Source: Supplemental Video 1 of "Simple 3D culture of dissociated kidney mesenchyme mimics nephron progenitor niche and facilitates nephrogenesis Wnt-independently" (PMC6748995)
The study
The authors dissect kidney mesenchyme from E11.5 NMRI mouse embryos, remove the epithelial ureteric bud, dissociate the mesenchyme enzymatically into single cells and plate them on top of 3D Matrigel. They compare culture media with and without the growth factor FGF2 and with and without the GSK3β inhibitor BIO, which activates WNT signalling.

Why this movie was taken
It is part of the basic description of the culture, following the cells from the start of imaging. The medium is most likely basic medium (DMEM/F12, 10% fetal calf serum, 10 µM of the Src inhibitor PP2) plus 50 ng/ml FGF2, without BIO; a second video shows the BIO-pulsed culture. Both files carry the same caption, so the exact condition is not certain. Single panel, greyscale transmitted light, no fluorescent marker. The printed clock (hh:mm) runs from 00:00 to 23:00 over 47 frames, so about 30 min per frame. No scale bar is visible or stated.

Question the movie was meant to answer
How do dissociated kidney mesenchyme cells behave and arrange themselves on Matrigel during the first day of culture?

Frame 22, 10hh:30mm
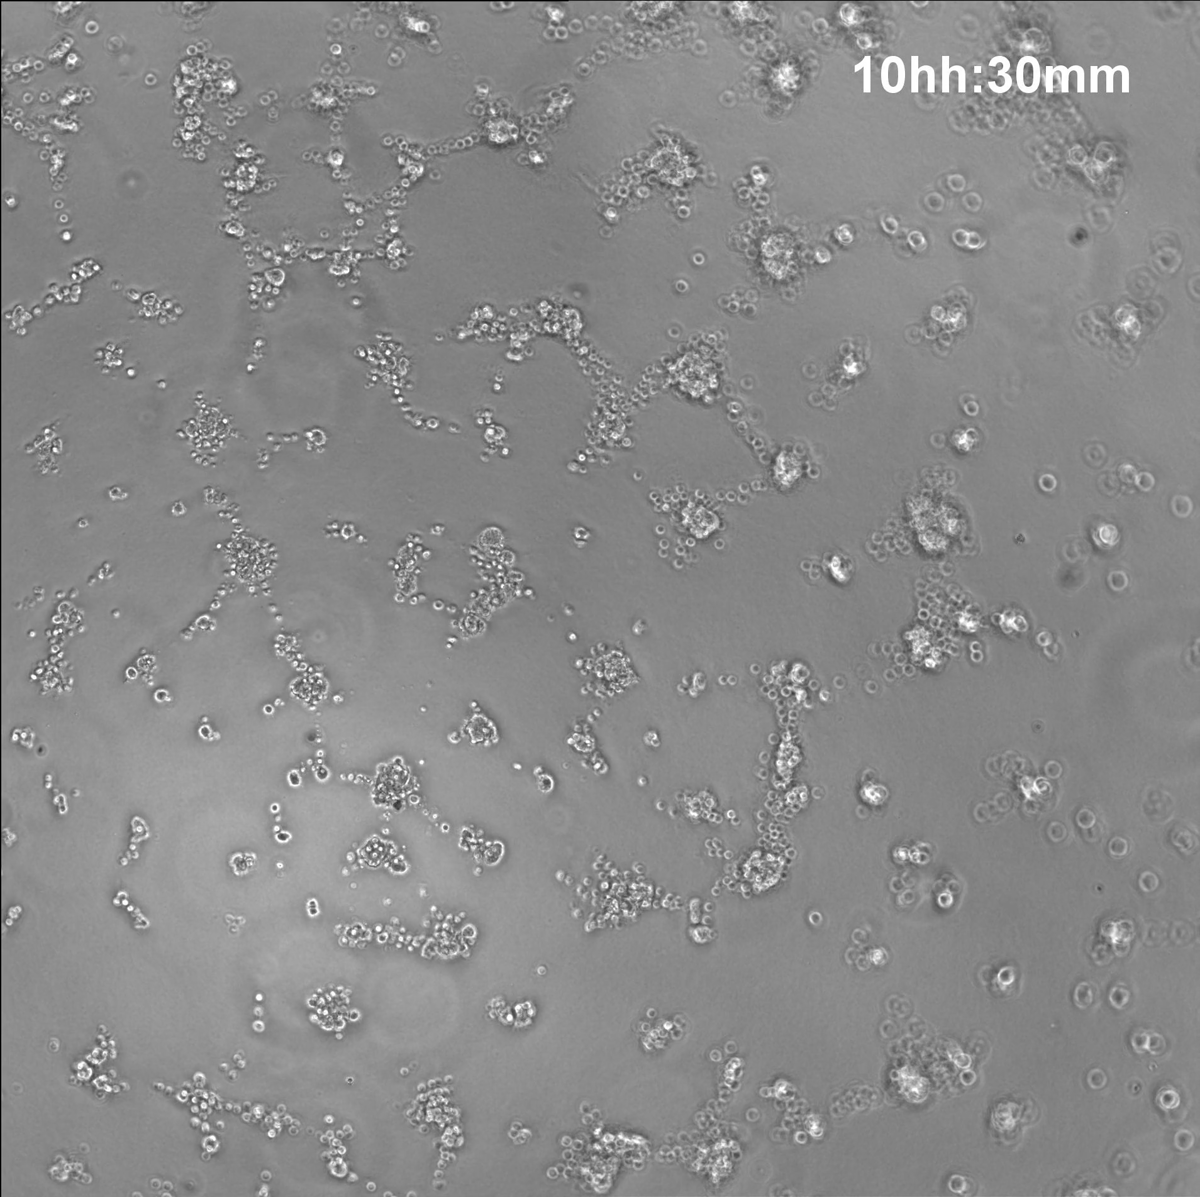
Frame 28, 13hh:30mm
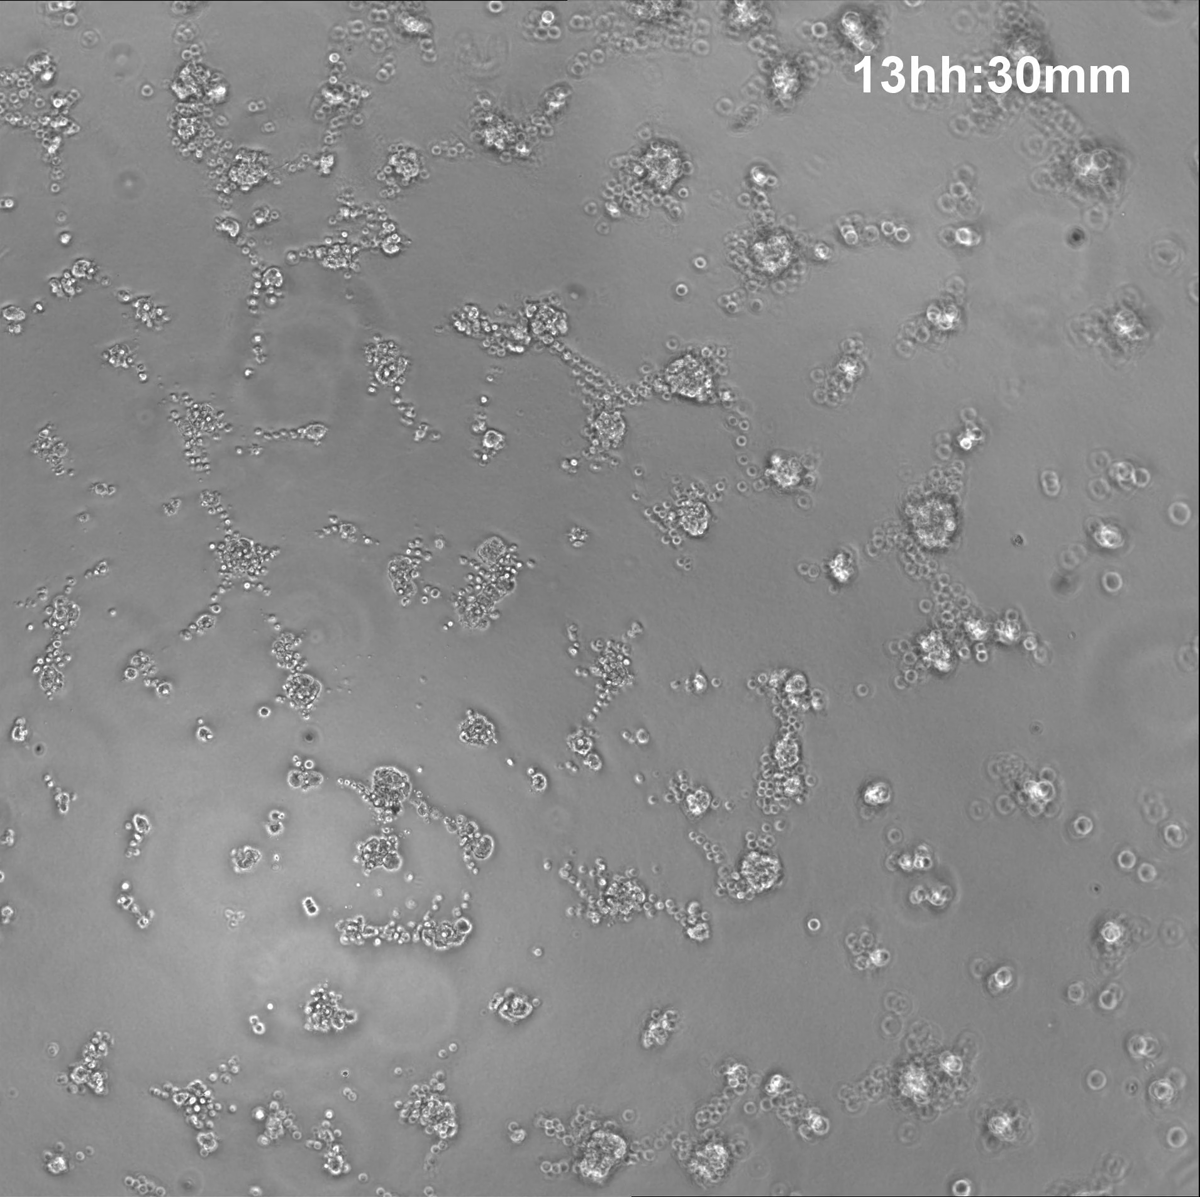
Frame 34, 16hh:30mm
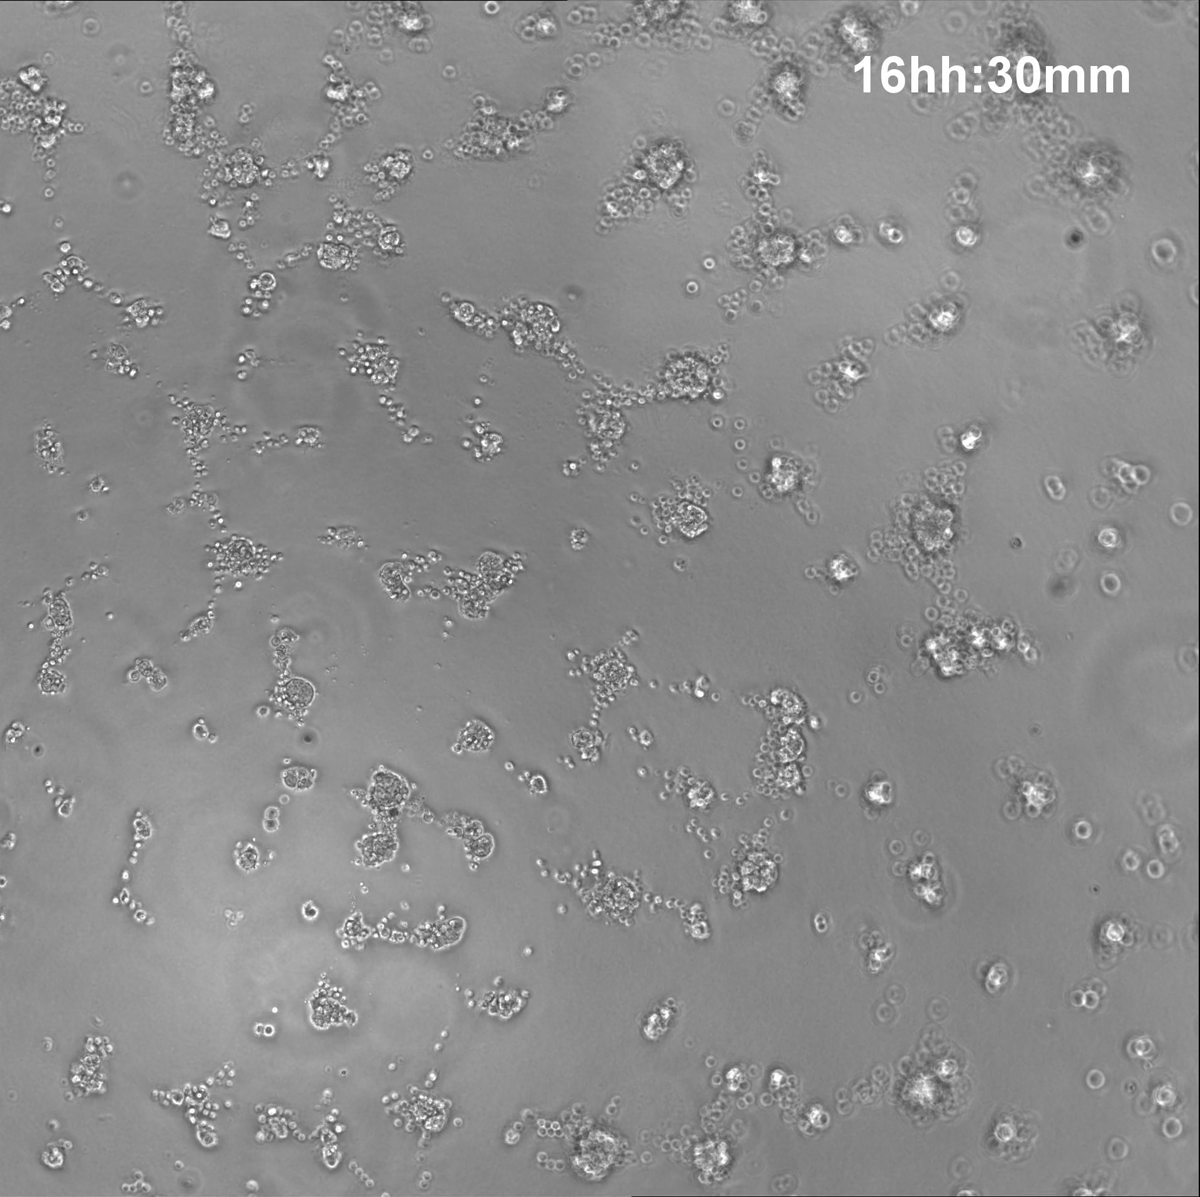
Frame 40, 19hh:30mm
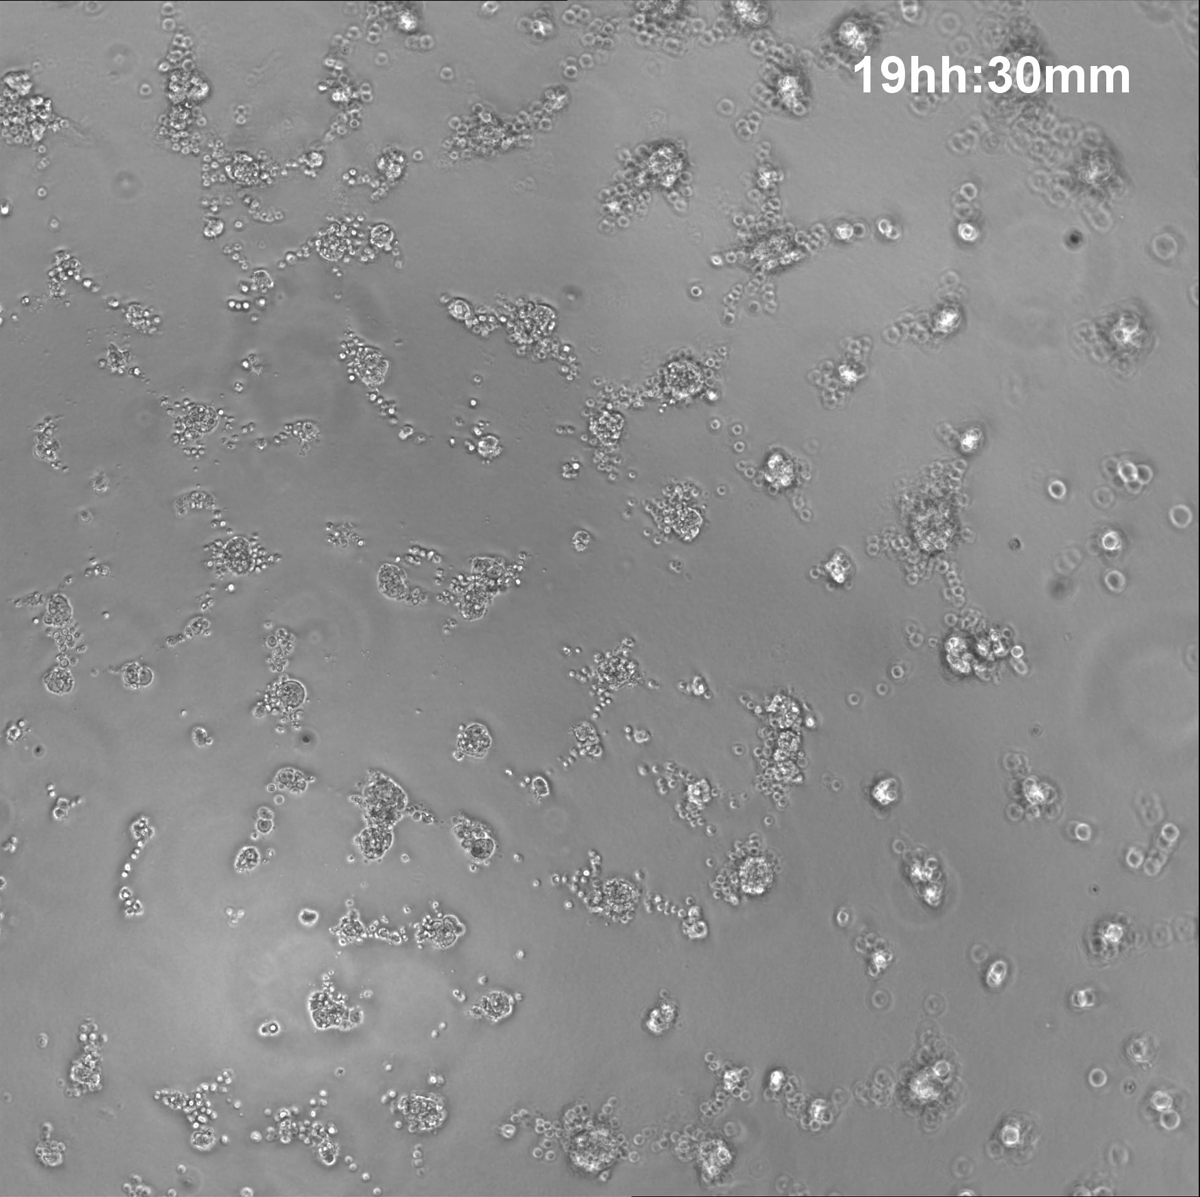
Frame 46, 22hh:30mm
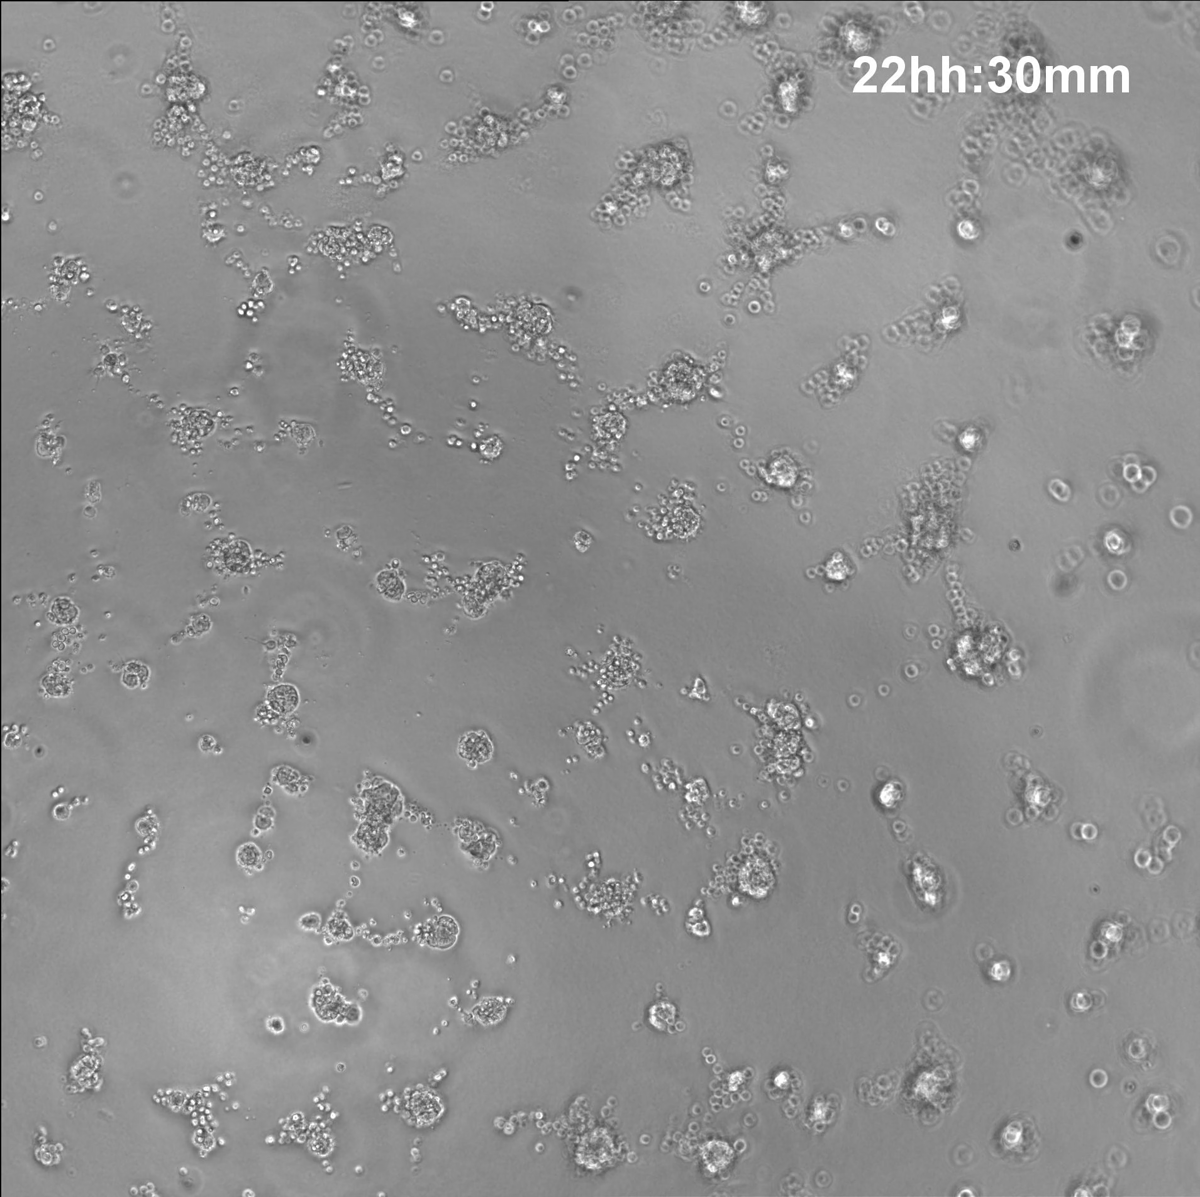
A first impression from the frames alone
Isolated doublets turn into single thick-rimmed bodies with no visible internal boundary. Seen: the pair near the strand is peanut-shaped around 13:00-13:30 and looks like one compact body with a dark centre and thick rim from about 15:00. The second pair still shows two units until about 18:00, then appears as one round body, ring-like with a dark centre at 19:00-19:30. Two similar events at different times argue against a single focus shift. Known: embryonic cells can compact strongly by cadherin adhesion, and cell-in-cell invasion (entosis) occurs in epithelial cells with weak matrix adhesion. Inference: extreme pairwise compaction, one cell lying over or inside the other, fusion, or death of one partner. Any of these would be informative, because pairs are the simplest unit of the aggregation.

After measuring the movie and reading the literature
Two cell pairs round up; ring was passing
Two of four isolated pairs of embryonic kidney cells in this movie pull together until no border can be seen, but the striking "ring with a dark centre" in one of them was a loose bright body passing over it, and nothing shows fusion or one cell entering another.

Dissociated kidney mesenchyme cells are expected to stick together, and the paper says they form spheroids within 17 h. The question was whether isolated pairs did something more unusual: become single bodies by extreme compaction, cell-in-cell entry, fusion or death. No membrane or nuclear label exists, so these cannot be tested directly.

Four isolated contacts could be followed in this movie. Two lost their measurable boundary, one kept it to the end, and one rounded but kept an internal line for hours.

The first pair is real. Two ring-like cells meet at 07:00-08:00 and flatten against each other. Over six hours the outline shortens (aspect ratio 2.05 to 1.52) and the bright line between them weakens. Between 14:00 and 15:00 the outline becomes round (1.03) and the line can no longer be measured. Neighbouring cells change sharpness by only a few percent then. Neither area nor dark core shrinks, which argues against a partner leaving. By eye, the core looks two-lobed again two to three hours later, but an automatic count does not recover two lobes. The simplest reading is two adherent cells whose contact plane tilts out of view. The bright rim is no sign of a new state: single cells have it and it reaches display saturation.

The second pair was misread. The ring at 19:00-19:30 comes from a bright round body lying over one member. It had stayed beside the pair for hours, and at 20:00 a matching body is free on the other side. Two cells are still seen afterwards. The pair rounds up only at 21:30-22:00, when its core looks three-lobed, so its cell number is uncertain; by 23:00 it is longer again. This removes much of the argument from two similar events.

The second video gave no clean case among three candidates: one stayed two bodies, one was defocused overlap, one spread. That is weak absence.

Contact tightening is known: membrane-labelled nephron progenitors on Matrigel form stable, cadherin-dependent aggregates upon Wnt activation (PMC11463967), and cadherin-driven contact expansion is general (PMC3722483). The source paper shows spheres and later stages, not pairs.

Verdict: partly confirmed; ordinary compaction with optical overlap, about 80%, for two of four pairs. Seen: rounding and loss of a visible line. Untested: which molecules act, and how many cells each late body holds. Interest is low.

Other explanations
1. Axial stacking or rotation alone, without stronger adhesion (~12%). For: fast last step; two-lobed look returns; a defocused pair in the other movie alternates between one and two. Against: ridge and aspect ratio fell for 6 h beforehand.
2. Cell-in-cell or entosis (~3%). For: dark core in a bright surround; the automatic count stays at one minimum. Against: single cells look the same; no inner vesicle; area does not fall; the only ring-enclosed body left the pair.
3. Fusion (~1%). Nothing specific for it; without membranes it cannot be strictly excluded.
4. Death or loss of a partner (~2%). Against: no area loss and no departing cell at pair 1's transition. Small specks exist, so debris is possible.
5. Focus artefact alone (~2%). For: a drop of a few percent in sharpness at f29-31. Against: neighbours barely change and shape changes too.
Not exclusive of these: division may add cells (three-lobed pair 2 at f44, rising area); undecided.

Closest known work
Nearest, opened by passages: PMC11463967. Mouse nephron progenitors on Matrigel, time-lapse with membrane label; contacts become stable and aggregates tight, dependent on cadherins/catenins, when Wnt is activated. Same: progenitor contact and tightening. Differs: E16.5 purified progenitors, CHIR induction, clusters.
PMC3722483 (opened by passages): review of cadherins lowering interfacial tension and expanding contacts. Same: general mechanism. Differs: not kidney.
PMC6748995 (source, opened): spheres within 17 h, no pair analysis.
Search openings only, not opened: PMC6481720 (suspended doublets), PMC9816111 and PMC12524069 (entosis).
Left as new: only the example of two unlabelled E11.5 pairs; no new principle.

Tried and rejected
First crops were misplaced because the thumbnail title offset was ignored; corrected in a check. Engulfment of the bright body by pair 2 (f39-40) was considered and rejected because a matching body is free in f41. Automatic doublet search gave mostly chains, triplets and debris; strips followed. Automatic tracking of the bright body failed. Search for engulfment in kidney mesenchyme returned no cell-in-cell paper in this tissue. My first draft counted one second-movie pair as staying in contact; the enlarged strip shows its gap reopening.

